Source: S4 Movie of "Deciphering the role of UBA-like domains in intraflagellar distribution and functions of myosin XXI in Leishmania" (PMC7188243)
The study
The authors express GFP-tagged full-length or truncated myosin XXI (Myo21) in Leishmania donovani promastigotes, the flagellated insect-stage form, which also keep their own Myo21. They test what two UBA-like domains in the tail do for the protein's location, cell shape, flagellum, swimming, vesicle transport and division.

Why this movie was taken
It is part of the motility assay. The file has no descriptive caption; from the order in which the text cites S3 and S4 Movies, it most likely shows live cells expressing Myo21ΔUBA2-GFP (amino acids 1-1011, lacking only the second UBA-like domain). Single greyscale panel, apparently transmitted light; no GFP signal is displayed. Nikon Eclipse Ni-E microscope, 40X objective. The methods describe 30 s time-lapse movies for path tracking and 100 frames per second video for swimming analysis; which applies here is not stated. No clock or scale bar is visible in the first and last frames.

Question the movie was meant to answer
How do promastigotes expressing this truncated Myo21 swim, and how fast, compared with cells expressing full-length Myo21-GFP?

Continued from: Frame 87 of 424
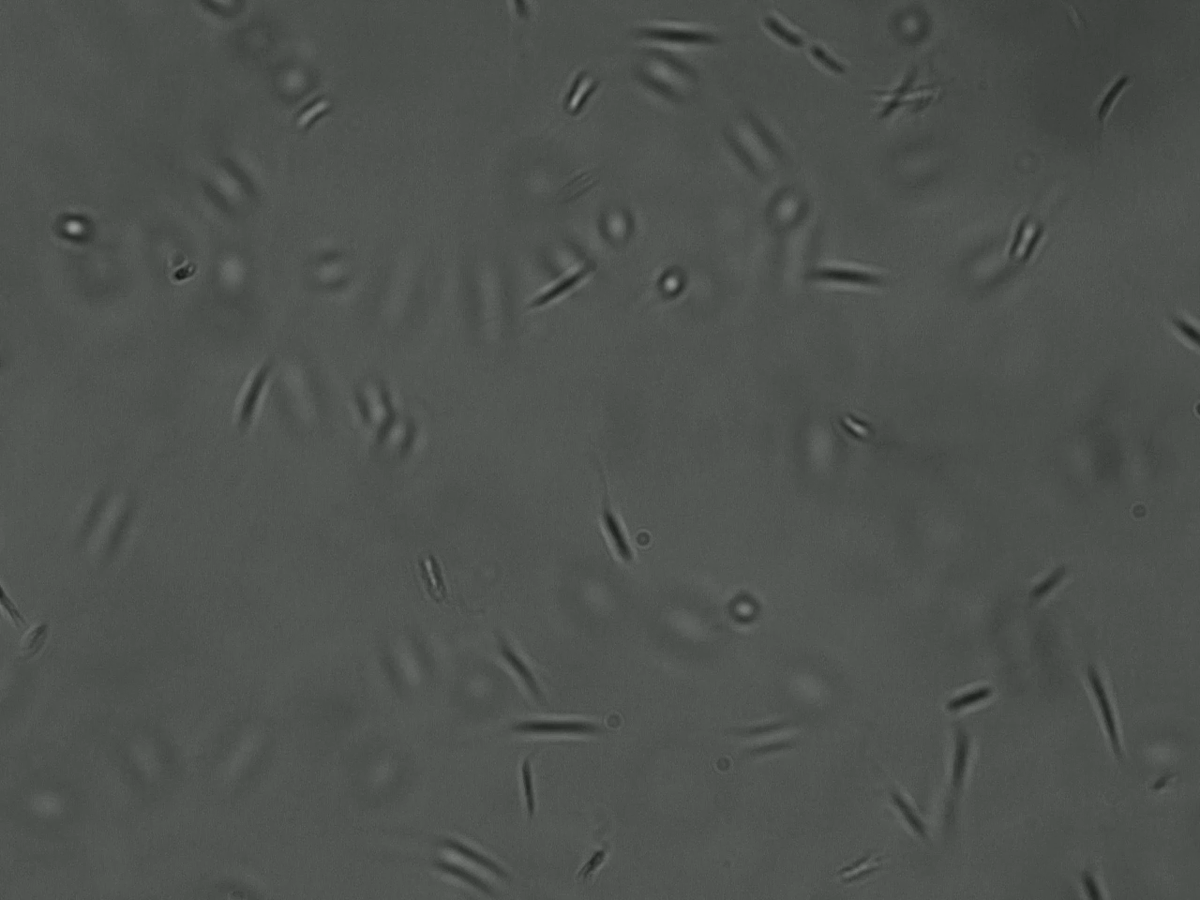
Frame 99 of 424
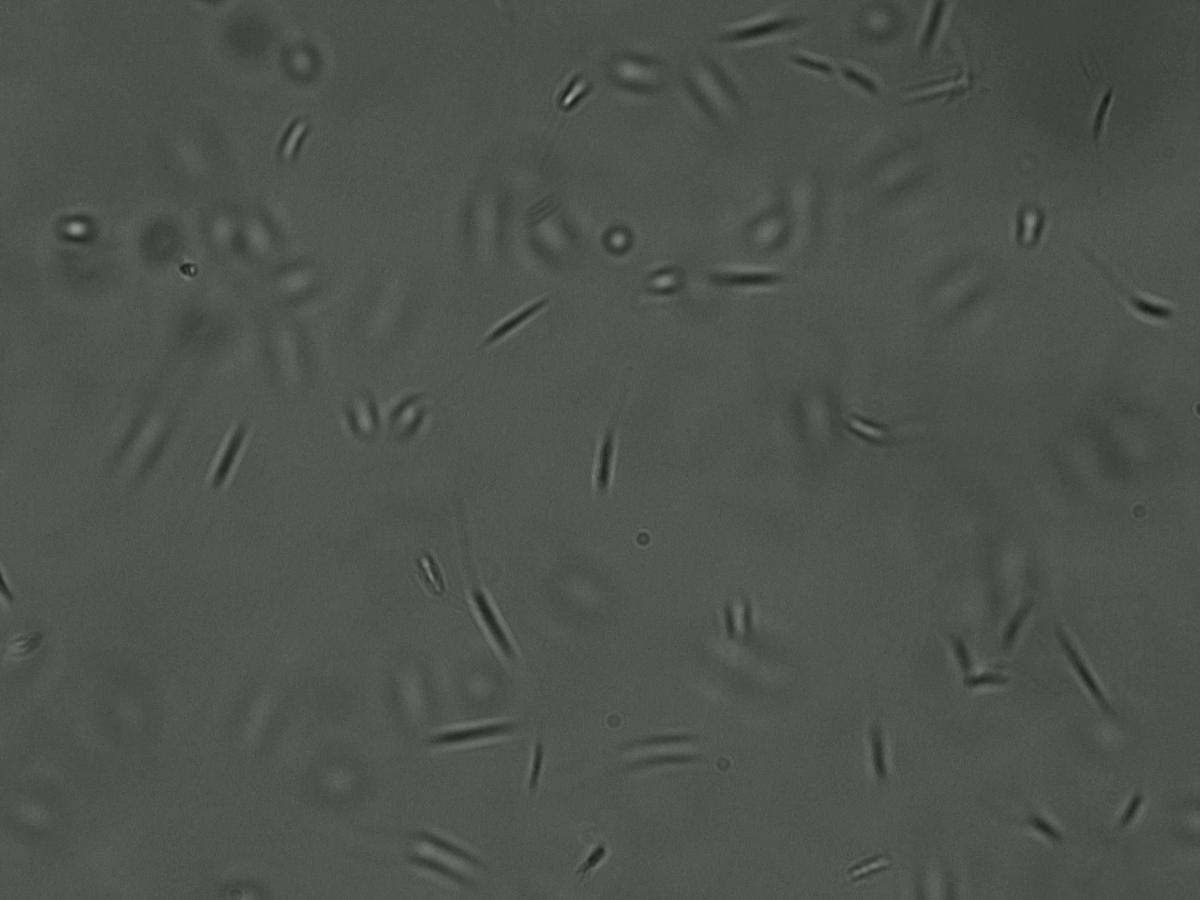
The promastigotes keep swimming flagellum first, now in several cells at once. A slender cell in the lower centre advances more than half a body length toward a flagellum that has come into view and is at least as long as its body, and the central cell continues about one body length behind its own while turning further. At least some cells with truncated Myo21 therefore carry long, working flagella. The cell entering at the side has its body angled away from its leading flagellum, so it is probably steering.

The end-to-end pair near the top moves and rotates together again at nearly unchanged spacing. This makes chance alignment less likely and posteriorly joined daughters in late cytokinesis more likely, though no connection is resolved. The slow pair at the opposite edge moves apart, weakening the case for division there.

A round lower-centre profile apparently becomes a short spindle, as expected of tilting. Several short flagellated cells, one with a long flagellum newly visible, still hardly travel, so length alone does not explain the uneven propulsion.

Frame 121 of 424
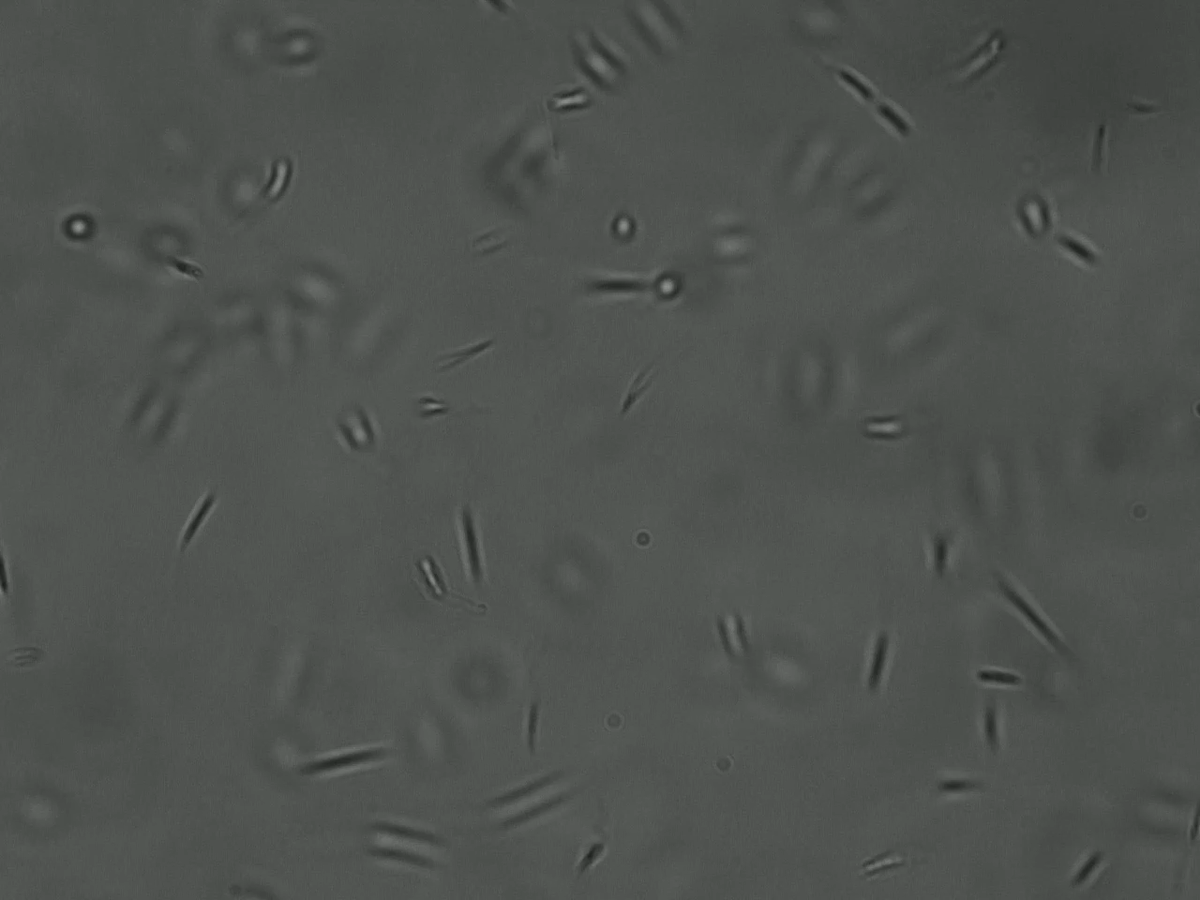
The promastigotes keep swimming by pulling and steering with the flagellum. The side-edge cell whose body was angled away from its flagellum has swung into line and runs about two body lengths toward where the flagellum pointed, supporting the steering reading. The slender central cell curves toward its own flagellum, and the long lower spindle exceeds one body length.

The end-to-end pair again travels and rotates together at unchanged spacing. A flagellum now shows at one outer end while the pair moves toward the other, as expected if posteriorly joined daughters are pulled by an unseen opposite flagellum. Late cytokinesis is more likely, though unproven.

The touching trio at lower right separates: two cells leave in opposite directions, one crossing the nearly stationary third, so this was passing contact. A compact dot opens into a short spindle, again fitting an end-on cell. Other flagellated cells pivot or stall, including one whose flagellum hooks at its tip; this single bend cannot reveal its wave direction or any truncation effect.

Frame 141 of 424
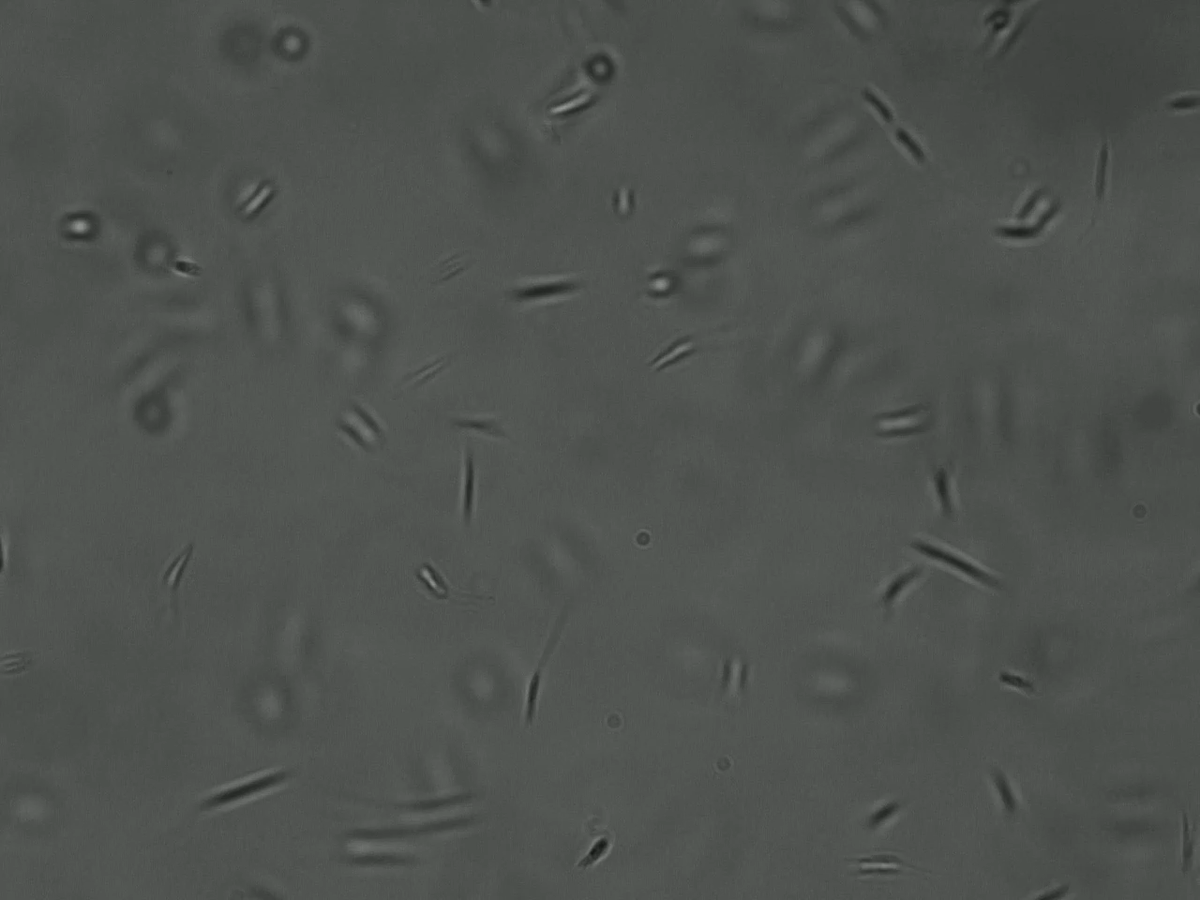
The promastigotes keep swimming flagellum first. Three slender central cells each move toward a visible flagellum, two by about a body length, while the lower-left one follows its own for most of a body length. The lower-centre swimmer now shows a flagellum clearly longer than its body, reinforcing that truncated Myo21 permits long flagella.

Stalled cells are not simply paralysed. One hooked flagellum changes its outline, keeping only a small bend at the tip, and another curls tightly into an S or loop just ahead of its body, while both bodies stay almost in place. Bending that is asymmetric, poorly coordinated or working against adhesion could produce little travel, though passive bending is possible and wave direction remains unresolved.

The end-to-end pair again advances and turns as a unit at constant spacing, further favouring joined daughters. Other contacts are transient: the long central spindle leaves its round neighbour, and a short cell crosses beneath another in the upper-right pair. Two blurred spindles shrink into dark rings, probably by tilting end-on.

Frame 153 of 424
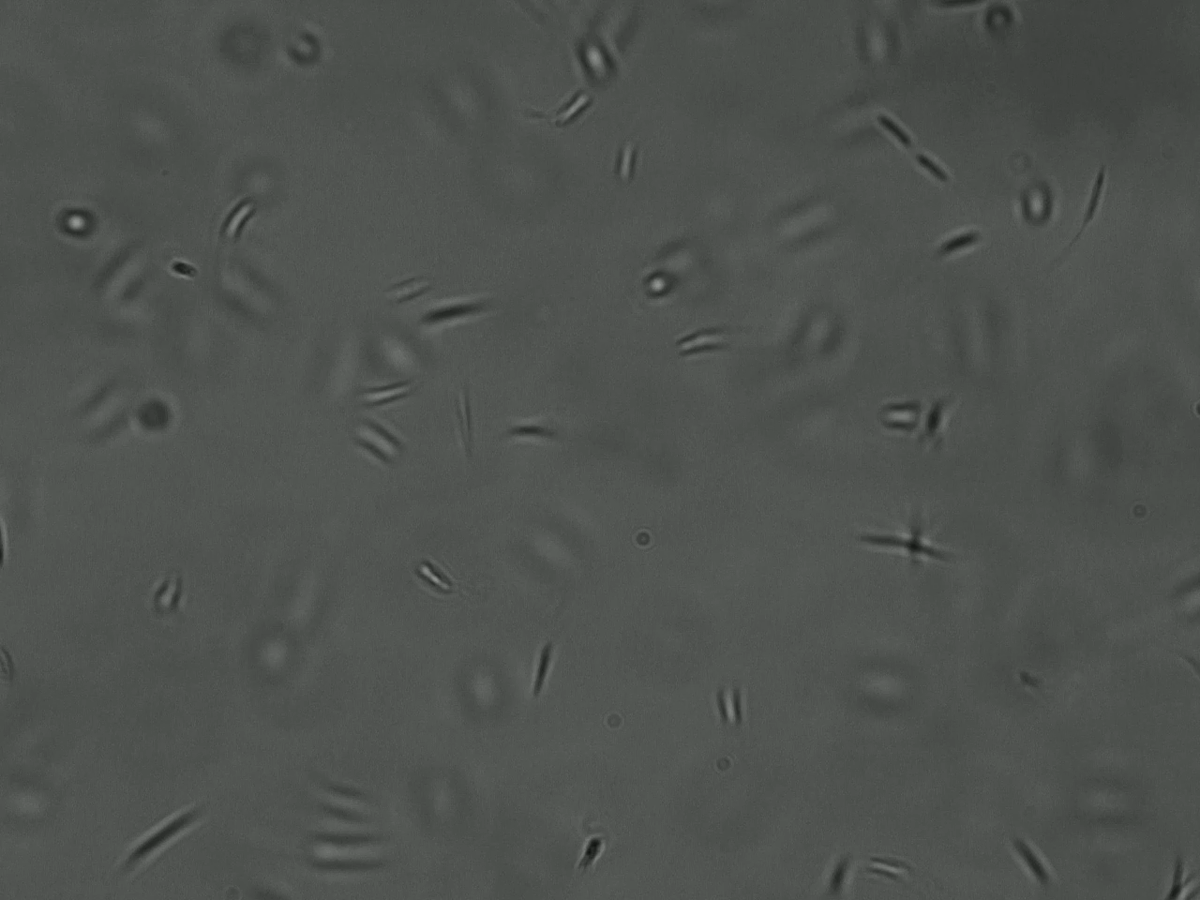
The promastigotes make another round of flagellum-led runs. The long lower-left spindle covers about one body length toward the faint flagellum at its leading end while its axis steepens, and the slender lower-centre swimmer advances about half its length behind its long flagellum. The right-hand cell creeps toward a flagellum that is now sharp. One upper-left body comes to lie curved, with a flagellum newly visible at its lower end, probably a steering bend.

The end-to-end pair again shifts and rotates together at nearly unchanged spacing, toward the same outer end as before. This persistence favours joined daughters, with one flagellum outpulling the other, though no bridge is resolved. The T-shaped central contact and the upper-right pair instead come apart, while the long right-hand spindle forms a cross with a shorter cell, probably by passing at another depth.

The two cells with looped or hooked flagella still hardly travel, so uneven propulsion persists; adhesion remains as plausible as a weak beat. A round top profile opens into an elongated body, consistent with tilting.

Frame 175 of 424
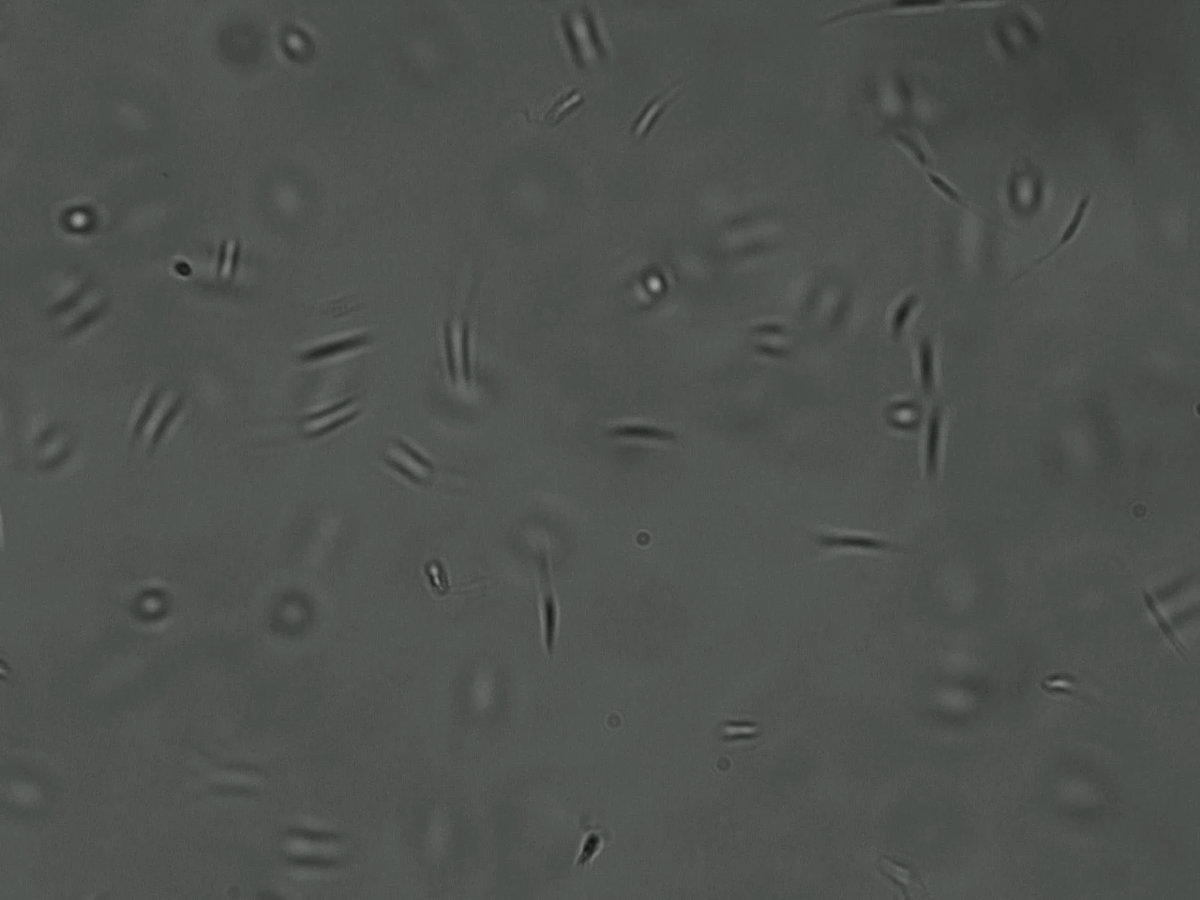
The promastigotes keep swimming behind their flagella, and two earlier guesses gain support. The curved upper-left cell straightens and moves about a body length toward where its flagellum pointed, as expected after a steering bend. At the cross, the shorter cell slides away along its own axis while the long spindle moves off nearly at right angles, so this was only a crossing.

The end-to-end pair again moves and turns together. A long flagellum now shows at its leading outer end, and the inner ends taper to almost meet. This fits posteriorly joined daughters in late cytokinesis, with the leading flagellum winning the tug-of-war, though abscission and a bridge remain unseen.

Other cells mostly turn: one lower-centre spindle swings from upright to crosswise with little travel. The hooked-flagellum cell pivots its body at a sharp angle to its flagellum, and the looped one stays put. Uneven propulsion persists, but cannot be assigned to the truncation.

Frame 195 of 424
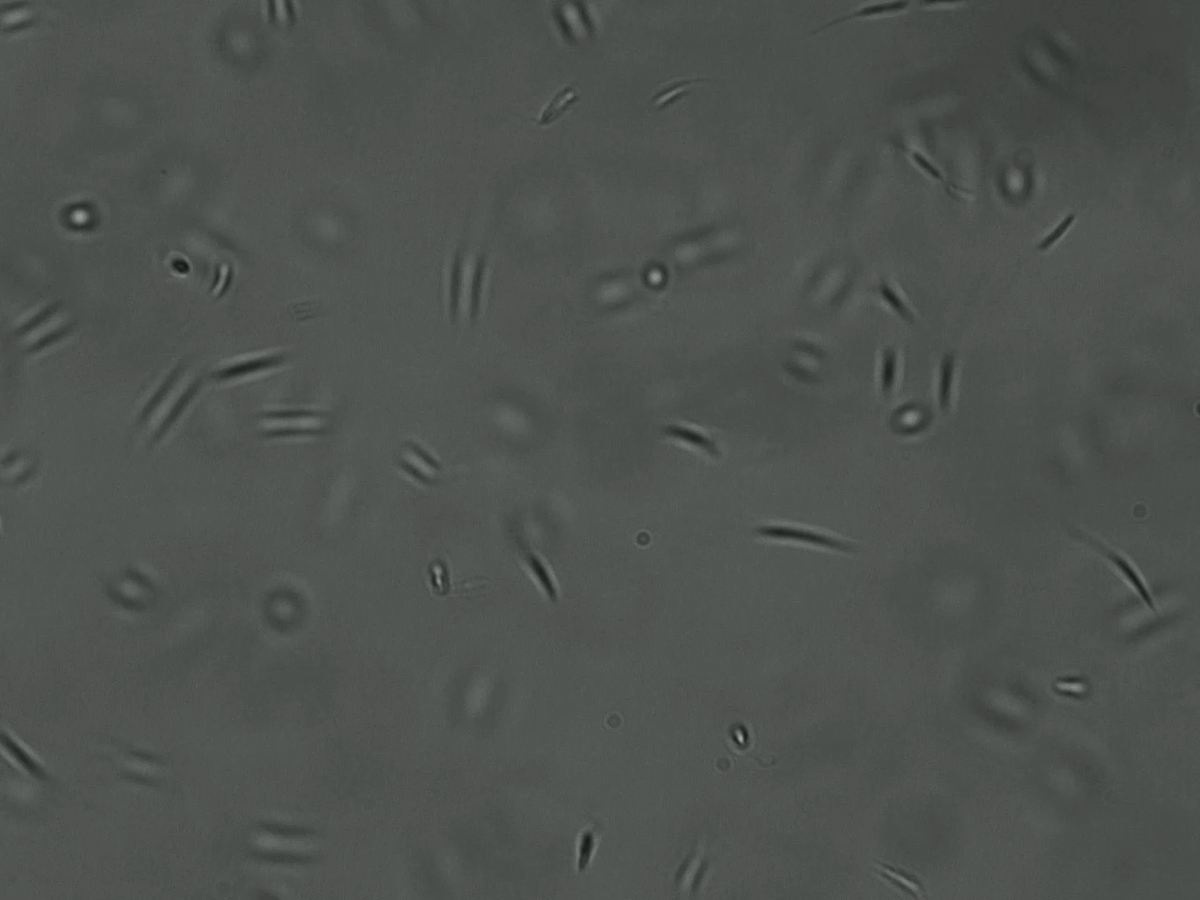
The promastigotes keep pulling themselves along behind their flagella. The paired-line central spindle rises about one body length toward a flagellum visible ahead of it earlier. The right-edge cell advances most of a body length behind its own, leaving its body slightly bowed, and the lower-centre swimmer also covers most of a body length while turning. Thrust and steering therefore continue together despite the truncated Myo21, although the waves are still unresolved.

In the right-hand column, the upper cell moves down as the middle one slips up past it. Their brief inverted V is another crossing, not division. The end-to-end pair shifts slightly with its inner ends still meeting, but its leading body now looks fainter and forked while the rear one sharpens. A joined pair rocking through the focal plane would do this, so cytokinesis remains likely but unproven.

A short horizontal spindle foreshortens to a dot with a hooked flagellum, a direct example of end-on tilting. The stalled flagellated cells still barely travel.

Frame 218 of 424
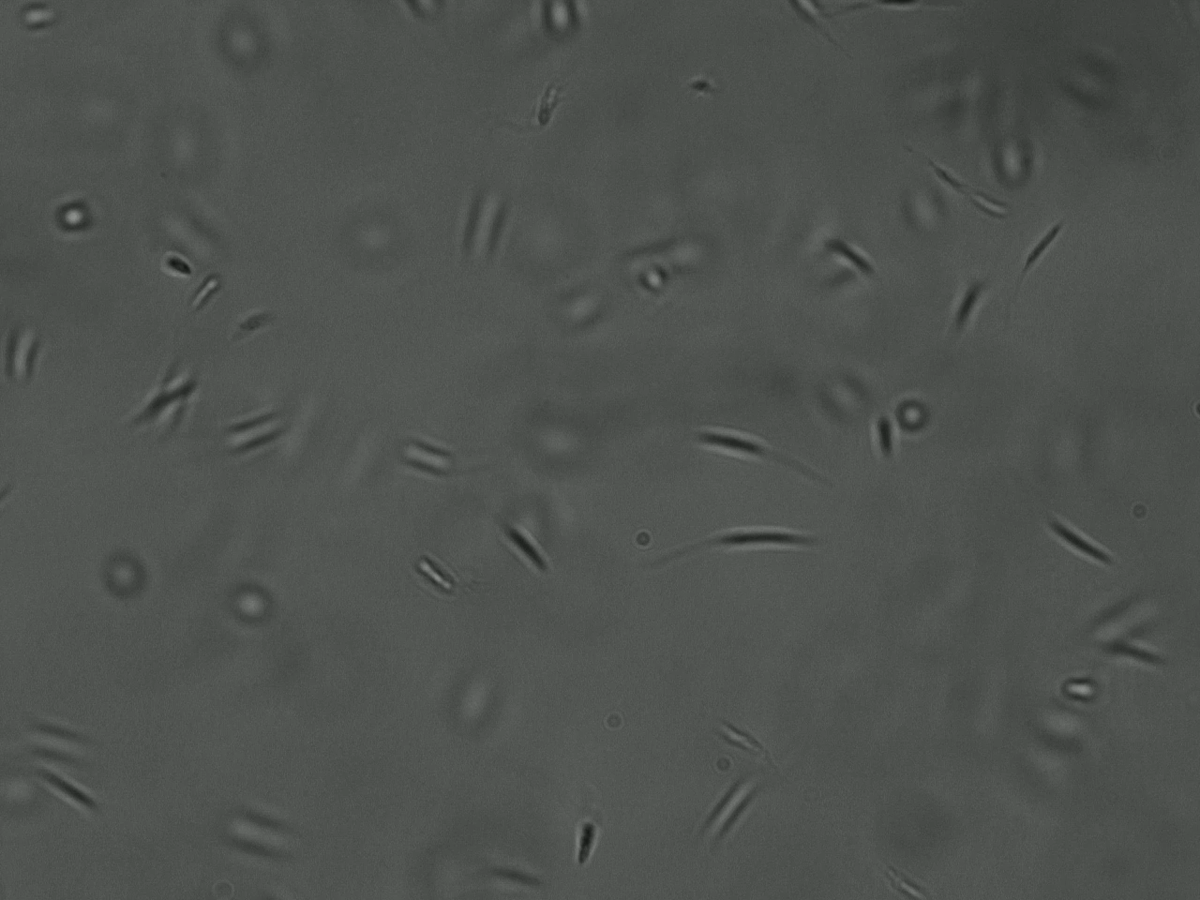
The promastigotes keep pulling themselves flagellum first. Two neighbouring central spindles show this best: each reveals a long flagellum at its leading end, and they advance in opposite directions, each less than a body length. A shared current could not do that. The right-edge cell also straightens from its bow as it moves along the line of its flagellum, consistent with a finished steering bend.

In the end-to-end pair, the leading body that looked forked is a spindle again, its inner end still meeting its partner's. The pair has moved on together with the rear body's flagellum trailing. This supports rocking through focus and still favours joined daughters, without showing a bridge.

The dot with the hooked flagellum reopens into a spindle almost in place, confirming reversible tilting, while a curved upper cell now foreshortens to a compact profile. On the left, one spindle runs about a body length onto another to form a cross, probably at a different depth. Propulsion remains uneven, with no full-length comparison.

